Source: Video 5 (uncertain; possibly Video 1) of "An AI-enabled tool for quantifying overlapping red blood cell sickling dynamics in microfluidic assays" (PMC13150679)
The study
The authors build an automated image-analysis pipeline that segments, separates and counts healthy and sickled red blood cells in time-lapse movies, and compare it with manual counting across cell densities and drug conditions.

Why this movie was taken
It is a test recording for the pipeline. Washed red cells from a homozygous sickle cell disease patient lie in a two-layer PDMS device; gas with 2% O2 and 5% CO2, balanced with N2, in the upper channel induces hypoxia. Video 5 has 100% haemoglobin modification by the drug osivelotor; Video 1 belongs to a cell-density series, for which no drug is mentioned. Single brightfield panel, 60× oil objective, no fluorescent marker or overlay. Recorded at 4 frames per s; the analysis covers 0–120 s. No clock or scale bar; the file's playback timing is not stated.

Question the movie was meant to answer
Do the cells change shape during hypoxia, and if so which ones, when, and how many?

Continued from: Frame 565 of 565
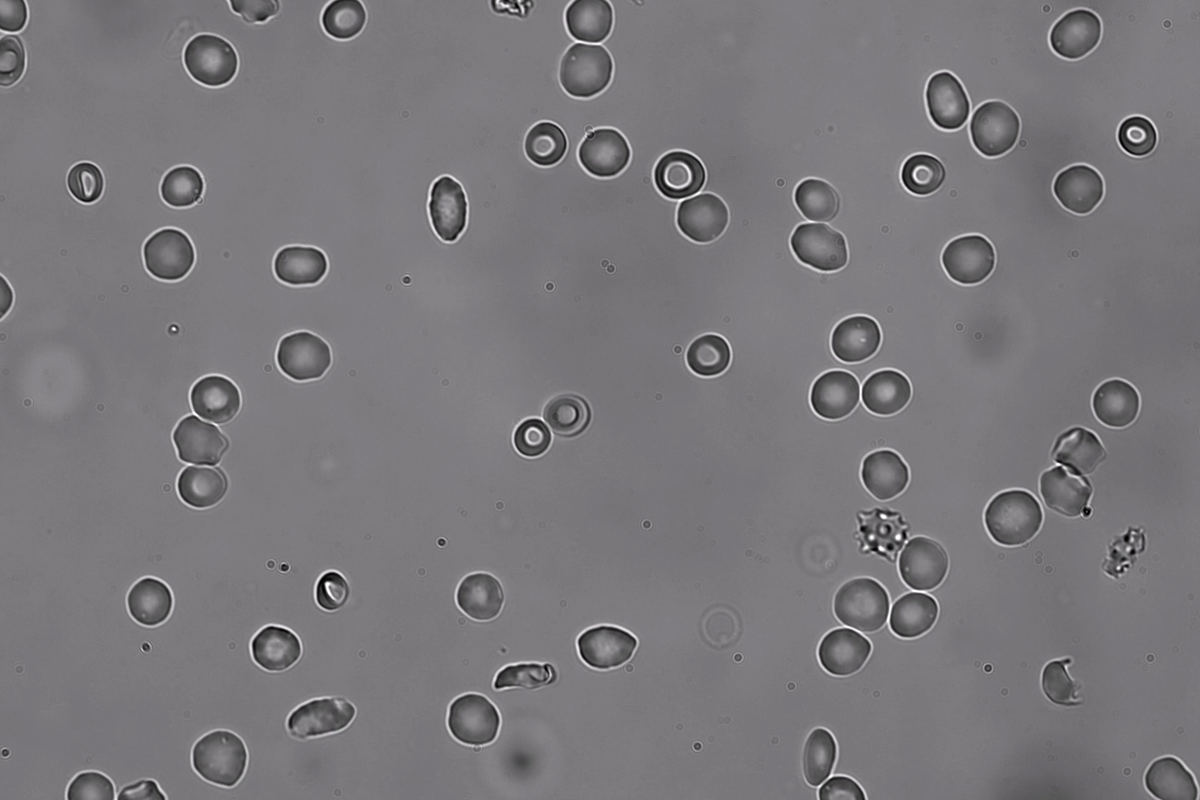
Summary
When haemoglobin S loses oxygen, it can polymerise into fibres that stiffen and distort the red cell; with oxygen restored, the fibres melt and the membrane skeleton can resume its resting shape. Times assume frame 1 is zero and no frames were dropped. Cells kept their initial shapes until about frame 31 (8 s), when one disc turned, followed by the elongated cell beside it. Half of the cells that could be timed had become mottled and scalloped by frame 59 (15 s), and the last clear conversion, in a cell at the field's edge, came at about frames 97–111 (24–28 s). Each switch usually took about half a second, so cells differed mainly in waiting time, which fits cell-specific nucleation delays that depend steeply on haemoglobin S concentration (PMC7334536). Shapes then stayed locked, with mainly passive drift and turning, through frame 495 (124 s). Recovery was more synchronous: half-recovery centred on frame 506 (126 s), with a few stragglers clearing from about frame 514 to the end, probably after reoxygenation. By frame 565 (141 s) most were smooth discs, while creased, notched and spiculated cells had returned to their abnormal shapes.

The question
Largely answered. Cells clearly change shape: compare frame 1 with frame 141, then frame 565. By eye, about 60 of 63 cells, including some cut by the edge and excluding ghosts, changed texture or outline, nearly all between frames 31 and 111. Responders include discs, ringed and cupped cells, and creased, notched and spiculated cells. The tilted and tapered ovals turned granular behind nearly smooth outlines, so an outline-only count would miss them. The tall oval, one folded cup and a cell barely in view showed almost no change; the tall oval was already rough. The gas switches are unmarked, so true delay times are unknown. Widespread sickling argues against full osivelotor modification. Among the paper's other recordings, one shows most cells staying smooth, as effective drug treatment should, and the others are denser and sickle widely. This is therefore probably the sparse member of the density series, though no caption confirms it.

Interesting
First, early sicklers tended to recover late. Across 34 cells with both times measurable, the rank correlation between onset and recovery is about −0.54, and the first disc to turn, the elongated cell and the tapered oval were among the last to clear. High haemoglobin S concentration, or little fetal haemoglobin, could shorten the delay and also make fibres persist to higher oxygen. The trend is fairly certain, its cause is not. Per-cell haemoglobin mass and volume across repeated gas cycles would test it.

Second, cells recover individual features: the creased pair's folds, the spicules, and the corner on the middle cell of the left-hand stack. This suggests shape memory in the membrane skeleton. I am confident of the recovery, less so of the mechanism. Repeated cycles, with spectrin labelling and density fractionation, could separate skeletal remodelling from dehydration.

Third, faint rings drift through the field without becoming mottled. They are probably haemoglobin-depleted ghosts, with moderate confidence, although some may be out-of-focus objects; no lysis was seen. Absorption imaging near 415 nm plus a membrane dye would test this, and controls before loading would show whether they formed during preparation.

